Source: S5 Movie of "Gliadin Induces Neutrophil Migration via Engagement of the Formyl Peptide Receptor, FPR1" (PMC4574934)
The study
The authors ask how neutrophils respond in the first hours after exposure to gliadin, the gluten component that triggers celiac disease, using mice and isolated mouse and human neutrophils. The gliadin is predigested with pepsin and trypsin (PT-gliadin) to mimic digestion.

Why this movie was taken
Earlier work found that gliadin can bind the chemokine receptor CXCR3. Here, neutrophils from the bone marrow of CXCR3-/- mice are filmed in an EZ-TAXIScan chemotaxis chamber at 37°C. There is no fluorescent marker; images are greyscale. Three stacked panels: upper, PBS (negative control); middle, fMet-Leu-Phe, a classical neutrophil chemoattractant (the methods give 100 nM); lower, PT-gliadin (the methods give 1 mg/mL). Frames were taken every 15 s; the methods give 30 min recordings, but this file has 100 frames. No clock or scale bar is visible. The side holding the stimulus is not stated, and the rectangular outlines are not identified.

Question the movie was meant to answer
How do neutrophils lacking CXCR3 behave in each of the three conditions, and does any movement have a preferred direction?

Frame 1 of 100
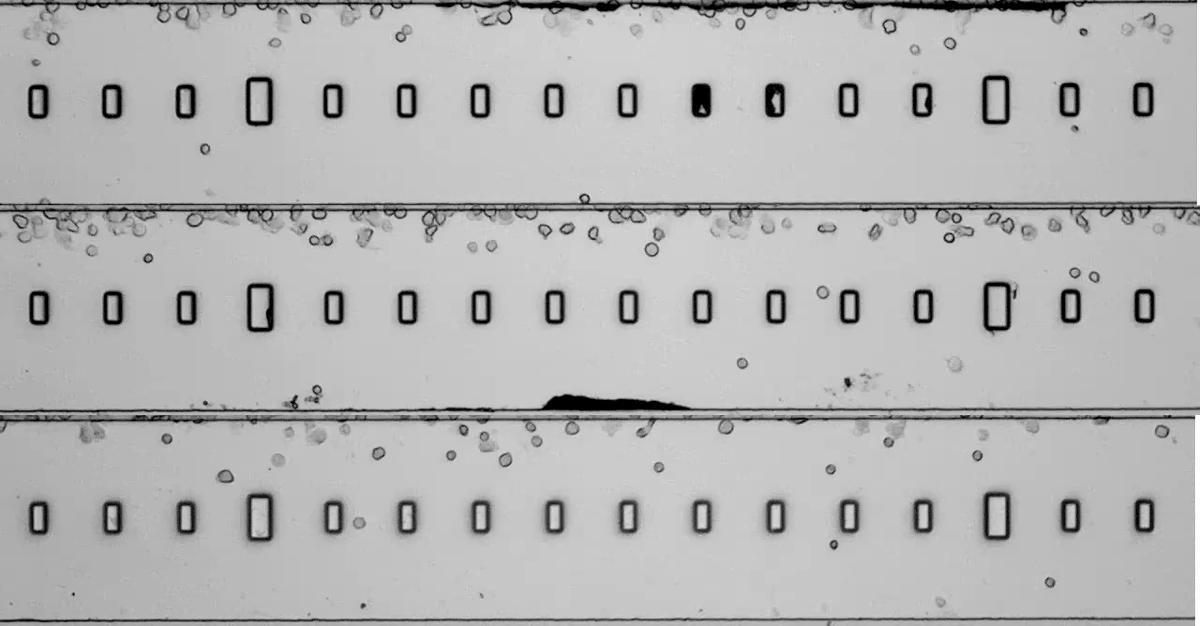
These are bone-marrow neutrophils lacking CXCR3, and each panel is a thin, shallow channel in which they can crawl between two edges. Neutrophils read chemoattractants through Gi-coupled receptors. Signalling that is stronger on one side drives Rac and actin assembly into a leading front, while myosin contracts the rear. fMet-Leu-Phe acts through formyl peptide receptors, so these cells should still be able to respond to it. The open question is whether PT-gliadin can mobilise them without CXCR3. If it does, another receptor must be sufficient, and the direction of travel will help separate chemotaxis from random, stimulated crawling.

At the start, most cells in all three panels sit along the same edge, probably the loading side. In another EZ-TAXIScan study, cells were lined up at one edge and the stimulus was then added to the opposite reservoir [PMC8163758], so it probably lies across the channel here, though this is not stated. Only a few cells lie farther out, mostly round and apparently unpolarised; they may have been carried there during loading. In the fMet-Leu-Phe panel, cells are more numerous near that edge and several are already elongated or irregular, which suggests early polarisation. Pale, flattened outlines there are probably spread cells. The PT-gliadin panel holds fewer, mostly round cells, so cell counts must be judged against unequal starting numbers. One still frame cannot show movement.

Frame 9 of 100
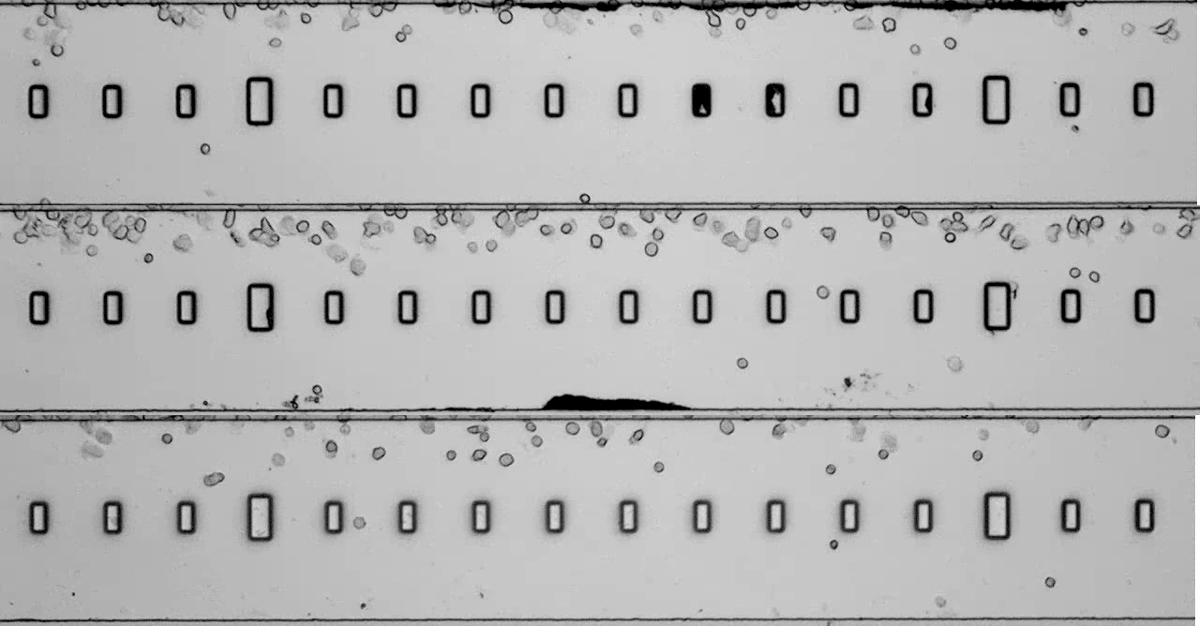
The CXCR3-deficient neutrophils are mobilising in response to fMet-Leu-Phe, so their formyl peptide receptor signalling and crawling machinery work without CXCR3. Over these two minutes, more cells emerge from the crowded edge and become elongated or irregular. Some pale, flattened cells lead, one advancing roughly two cell diameters into the channel, probably on a broad actin-driven lamellipod. The net shift is towards the opposite edge, as expected if the stimulus lies there, but cells spreading from a one-sided start would also drift inward.

Several round cells already in that channel stay put, so not every marrow cell responds; these may be immature, poorly attached or damaged.

With PBS, one round cell with pale, spread material behind it moves inward by about a diameter, and a few others change shape near the edge. Some marrow neutrophils therefore crawl without added stimulus, but no group advances. With PT-gliadin, one elongated cell creeps mainly sideways and a couple of others move slightly inward, while most remain round and in place. That is too little, too early, to call chemotaxis or to rule out a slower response.

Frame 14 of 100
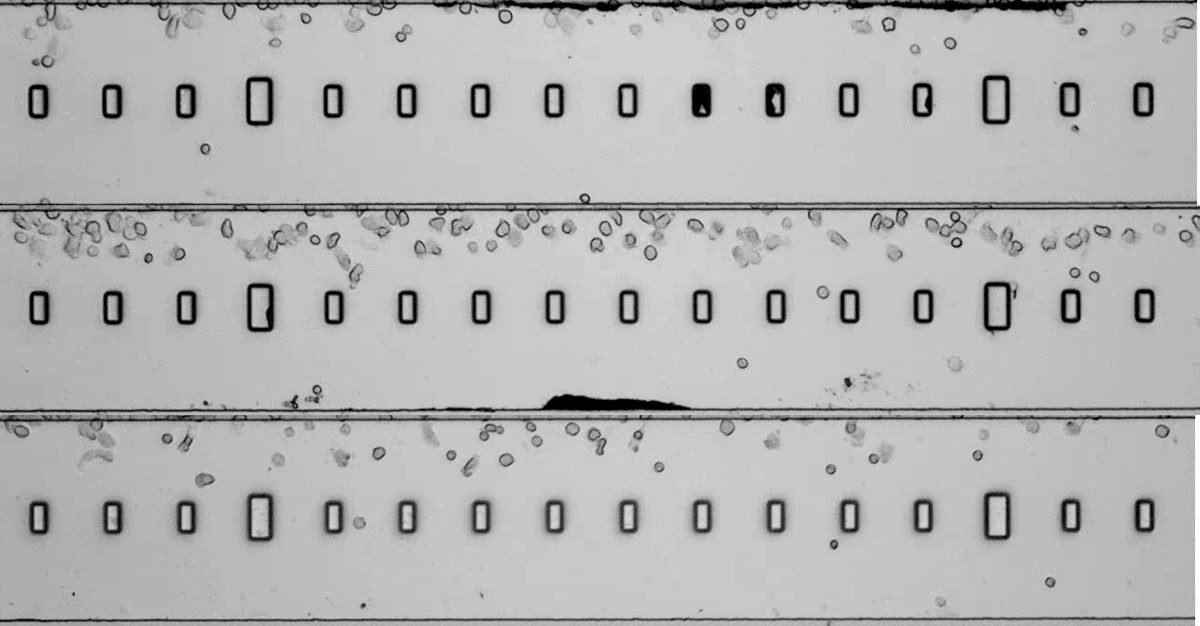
The PT-gliadin panel now shows a clearer, though still patchy, response: CXCR3-deficient neutrophils there are changing shape. Over about 75 s, one compact round cell flattens into a pale, irregular form, and another stretches into an elongated cell reaching inward. Near the edge, a few others lengthen. Such changes imply actin-driven protrusion and spreading, so CXCR3 cannot be essential for all activity here. Their displacements are only about a cell length or less, and the earlier creeping cell still drifts sideways, so this is activation without established direction. Many neighbours stay round.

With fMet-Leu-Phe, the population continues inward. The leading cell turns from broad and flat to narrow and lobed while gaining only a short distance, with two cells close behind. That probably reflects a reshaped front and contracting rear; following could be a shared path or signals between cells, but chance is enough.

With PBS, the cell already crawling gains nearly another diameter inward and a few others near the edge change shape. This baseline motility, as fast as many stimulated cells but confined to very few, must be subtracted.

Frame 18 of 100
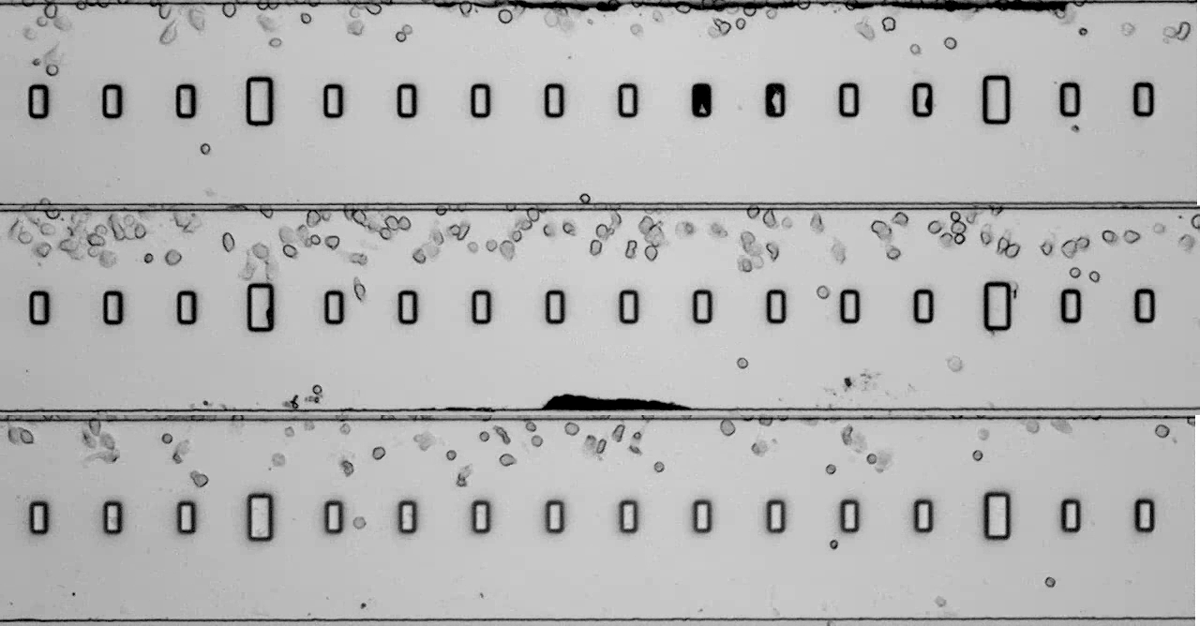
The fMet-Leu-Phe population keeps advancing, and cells at its front differ in shape and heading. Over this minute the leading cell draws its lobed body into a narrow spindle and gains roughly one cell diameter inward, probably alternating protrusion with rear contraction. The cell behind it flattens and stretches sideways instead, which weakens the idea that it was following the leader. Farther along the channel, two very pale, spread cells push thin extensions inward to the large rectangular structure, as expected of broad lamellipodia.

With PT-gliadin, several CXCR3-deficient neutrophils now crawl as well as change shape. The irregular spread cell compacts and moves inward by a bit less than a cell diameter, and the elongated cell advances inward by about one. Another pale cell moves obliquely inward, while the earlier creeper still slides sideways. This strengthens the case for CXCR3-independent motility, but mixed headings and many stationary round cells leave chemotaxis unproven.

With PBS, a second cell emerges and crawls inward by about a diameter while the first gains somewhat less. Individual gliadin responders are therefore no faster than these cells yet; the difference is how many take part.

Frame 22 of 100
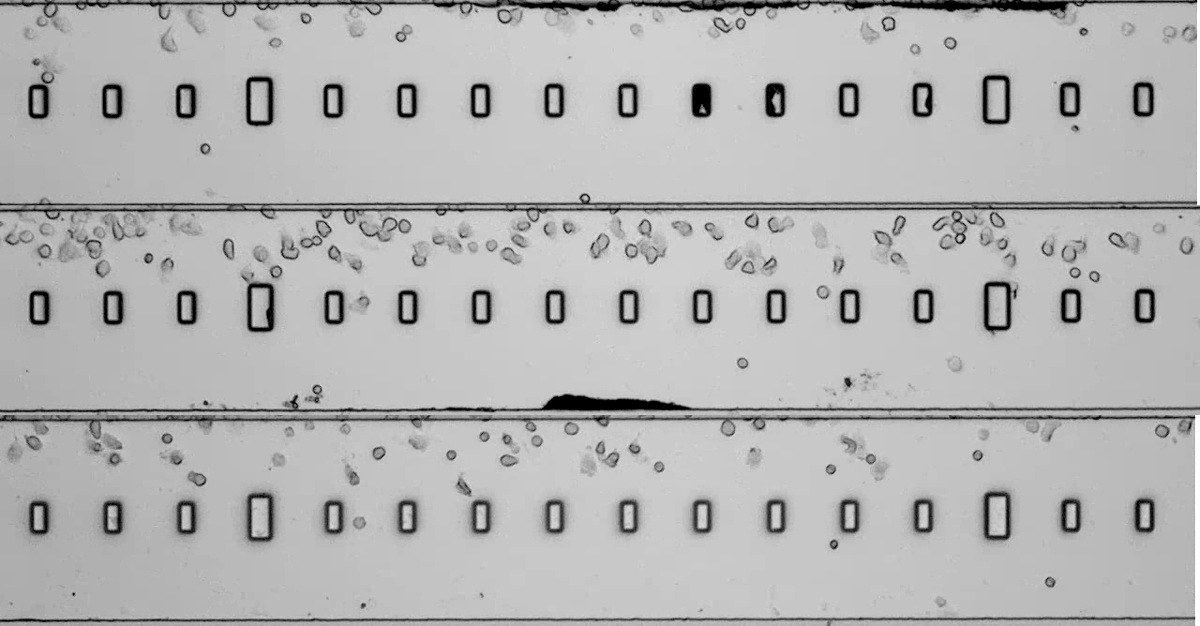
Gliadin-exposed CXCR3-deficient neutrophils are now making more coherent progress into the channel. In one cluster near the edge, an elongated cell moves inward by nearly two diameters in a minute and a pale, spread neighbour by about one. Farther in, the two irregular cells noted earlier each gain roughly half to two-thirds of a diameter, also inward; one keeps pale material behind its denser body, probably a trailing rear or a thinly spread margin. Sustained progress over successive frames suggests polarity that persists rather than flicker in shape. The earlier creeper still slides sideways and round cells stay put, so an inward bias is emerging in responders only; one-sided loading could produce some of it.

With fMet-Leu-Phe, the leader re-spreads from a spindle into a broad, flattened cell and gains just under a diameter, consistent with continuing cycles of protrusion and contraction. The cell behind compacts its stretched body but barely advances.

The two crawling PBS neutrophils slow, gaining about half a diameter each, while the rest make only minor shifts.

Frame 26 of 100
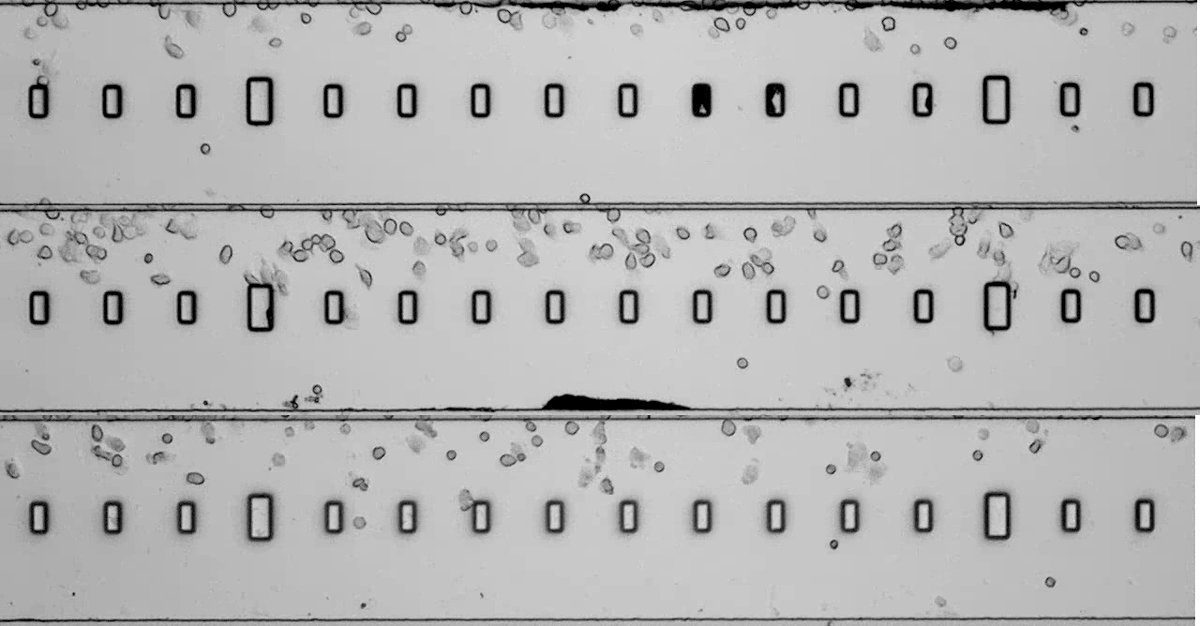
Under PT-gliadin, more CXCR3-deficient neutrophils are joining the inward movement, and the cells already moving keep their heading, which supports stable polarity without CXCR3. In the edge cluster, the elongated cell gains about two more diameters and its pale neighbour about one, while another cell spreads out from the edge behind them. This loose file could reflect neighbour signalling such as LTB4, known from other neutrophil swarms, but a shared starting point explains it equally well. Farther in, one responder advances about a diameter to a rectangular structure and broadens there; the other draws in its pale trailing material and compacts, probably by rear contraction. Round cells still stay put.

With fMet-Leu-Phe, the leader thins against a rectangle and slips inward about a diameter. The cell behind it, nearly stalled before, becomes a spindle and gains slightly more, whereas another flattened cell moves sideways.

One PBS cell also moves inward by roughly a diameter, so inward movement alone is not proof of chemotaxis.

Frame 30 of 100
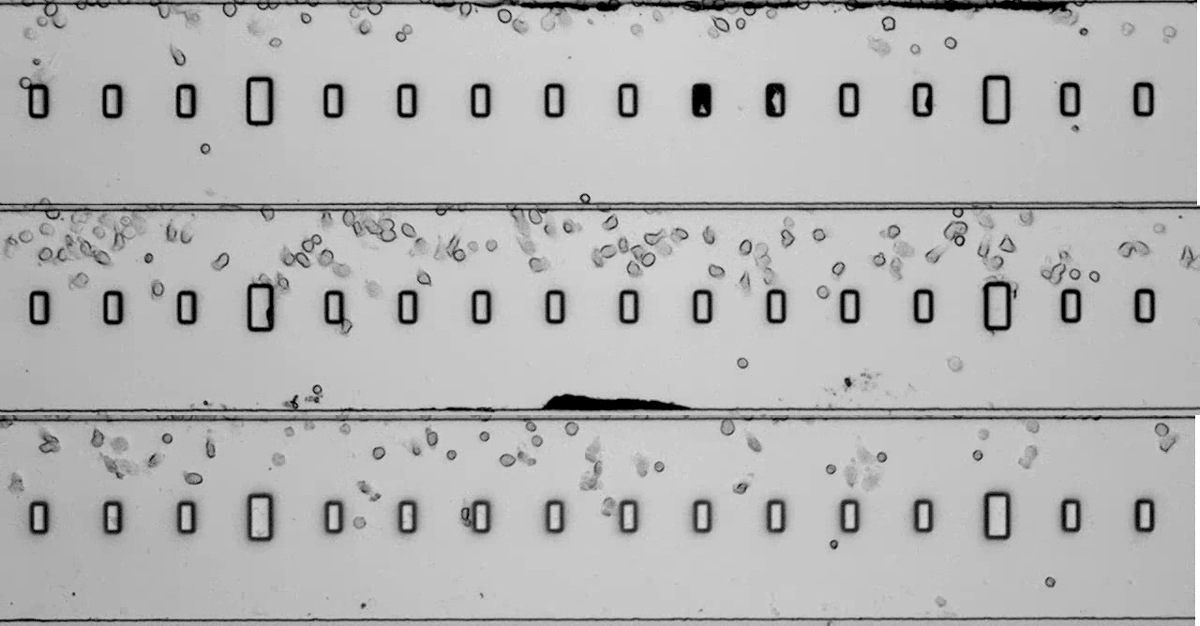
Gliadin-exposed CXCR3-deficient neutrophils keep heading inward, so motility without CXCR3 now persists across several shape cycles. The elongated cell that led the edge file gains a bit over a diameter and flattens pale as it reaches a rectangle. Its pale neighbour slows and the cells behind close up on it, which fits contact or a shared path as well as signalling. The responder that broadened against another rectangle draws into a narrow, dense body and slips about a diameter along its side, probably squeezing past by rear contraction. The other stretches out and moves obliquely inward. A small round cell also starts to spread, but most round cells remain still.

With fMet-Leu-Phe, the leader clears the inner corner of its rectangle and rounds up, while the spindle behind gains about a diameter and flattens again.

Under PBS, the first crawling cell has reached the row but turns sideways along a rectangle, by over a diameter. The second narrows into a teardrop and moves slightly inward, and another spreads and shifts about a diameter. Baseline crawling is therefore real and can reach the row, though few cells take part.

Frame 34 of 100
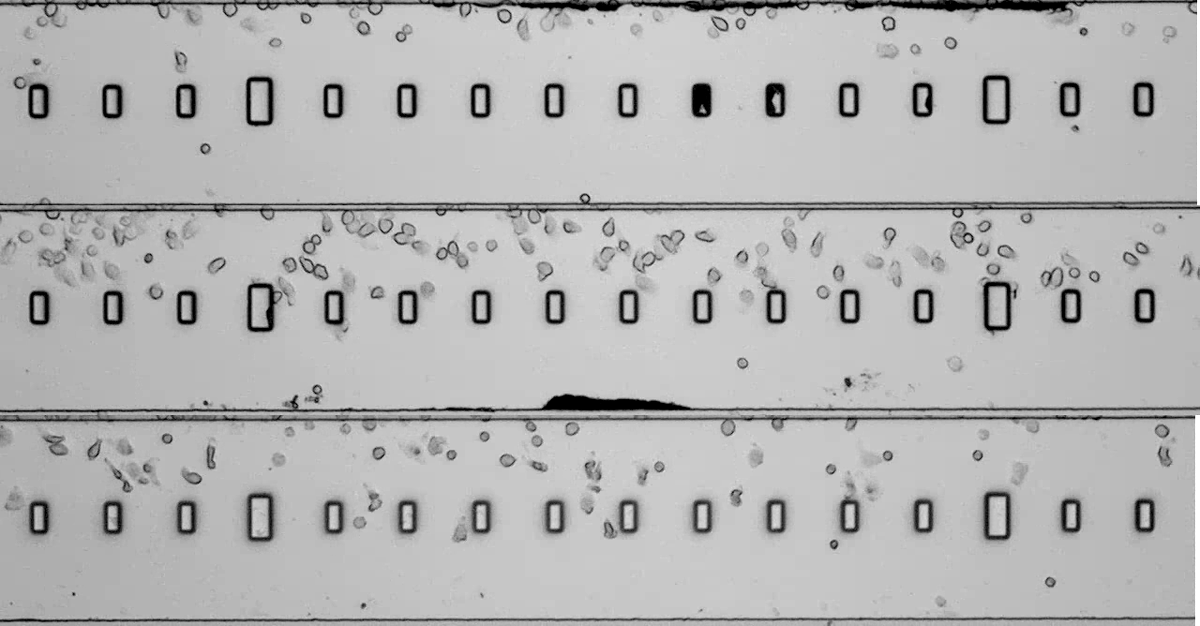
CXCR3-deficient neutrophils under PT-gliadin keep crawling inward as they change shape, and in this minute their foremost cells outpace those in the fMet-Leu-Phe panel. The narrow cell beside one rectangle re-spreads and gains about a diameter, reaching the rectangle's inner end. The former leader of the edge file narrows against another, then draws up a thicker rear as it slips along by about the same distance. Its pale neighbour, earlier stalled, pulls ahead again by roughly one and a half diameters, so contact behind it was at most a brief obstruction. Nearer the edge, another cell spreads out of an elongated shape and the recently activated small one moves obliquely inward, so recruitment is staggered; several round neighbours remain inert.

With fMet-Leu-Phe, the leader mostly pauses and puts out a faint spread margin, the cell behind compacts, and others farther back continue inward. These cells may simply be between protrusive phases.

PBS cells make only small shifts, one sideways, which favours a stimulus effect but does not prove gradient sensing.

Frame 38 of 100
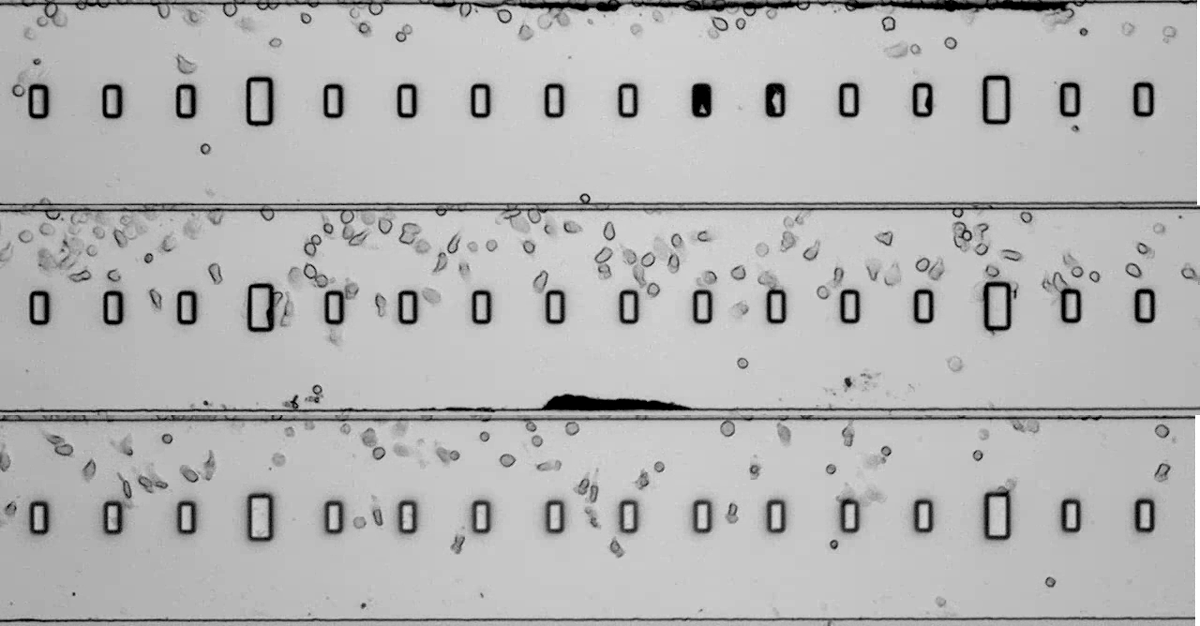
The foremost CXCR3-deficient neutrophils under PT-gliadin keep their inward polarity past the row of rectangles, so following those walls cannot alone explain their heading. One gains about a diameter beyond its rectangle's inner end; the other slips clear of its neighbouring rectangle by nearly two. Behind them the file and the narrow responder also move inward, and a spread cell elsewhere travels about two diameters, obliquely, to a large rectangle. Several trail faint tails toward the starting edge, probably contracting rears or retraction fibres. This fits chemotaxis without CXCR3, although persistent crawling from a one-sided start is not excluded. A round cell beside the responder stays inert.

With fMet-Leu-Phe, the leader spreads forward, then retracts slightly for little net gain. Two touching round cells stretch out, one moving inward and the other drawing into a teardrop, so some round cells are slow responders rather than unresponsive.

PBS cells show only small shifts and some spreading, and none newly crosses the row.

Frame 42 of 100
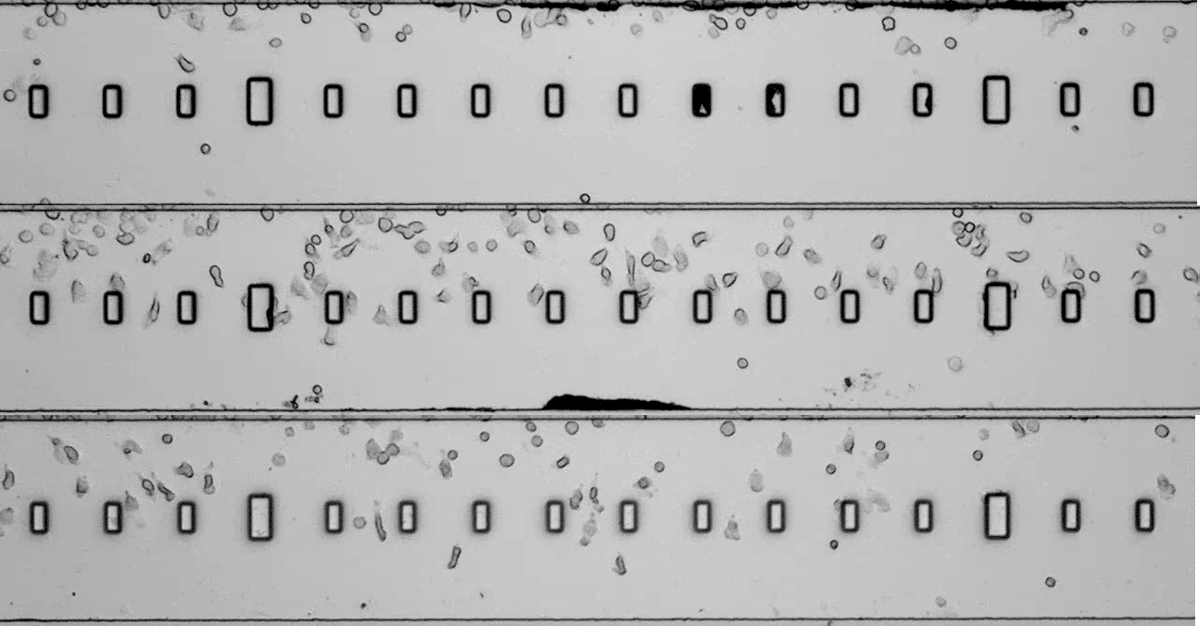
The foremost CXCR3-deficient neutrophils under PT-gliadin keep their inward polarity in open channel, well past the rectangles. Each of the two leaders gains about a diameter in this minute, one drawing its lumpy body into a narrow spindle. The file behind is stretching rather than advancing as a block: its front cell spreads pale inward, while those behind move less, so each cell probably runs its own protrusion-contraction cycle. The narrow responder elongates beside its still-inert round neighbour. Elsewhere a cell beside a rectangle broadens and gains about a diameter, and a small round cell spreads inward, so recruitment continues. A cell nearer the edge contracts sideways by about one diameter; not every responder shares the heading.

With fMet-Leu-Phe, the leader narrows with almost no net gain, while cells behind it reach the row, so its stall does not represent the population. One follower compacts while shifting sideways.

PBS cells shift only slightly, mostly sideways. Gliadin's inward bias therefore exceeds baseline, but the gradient's direction remains assumed.

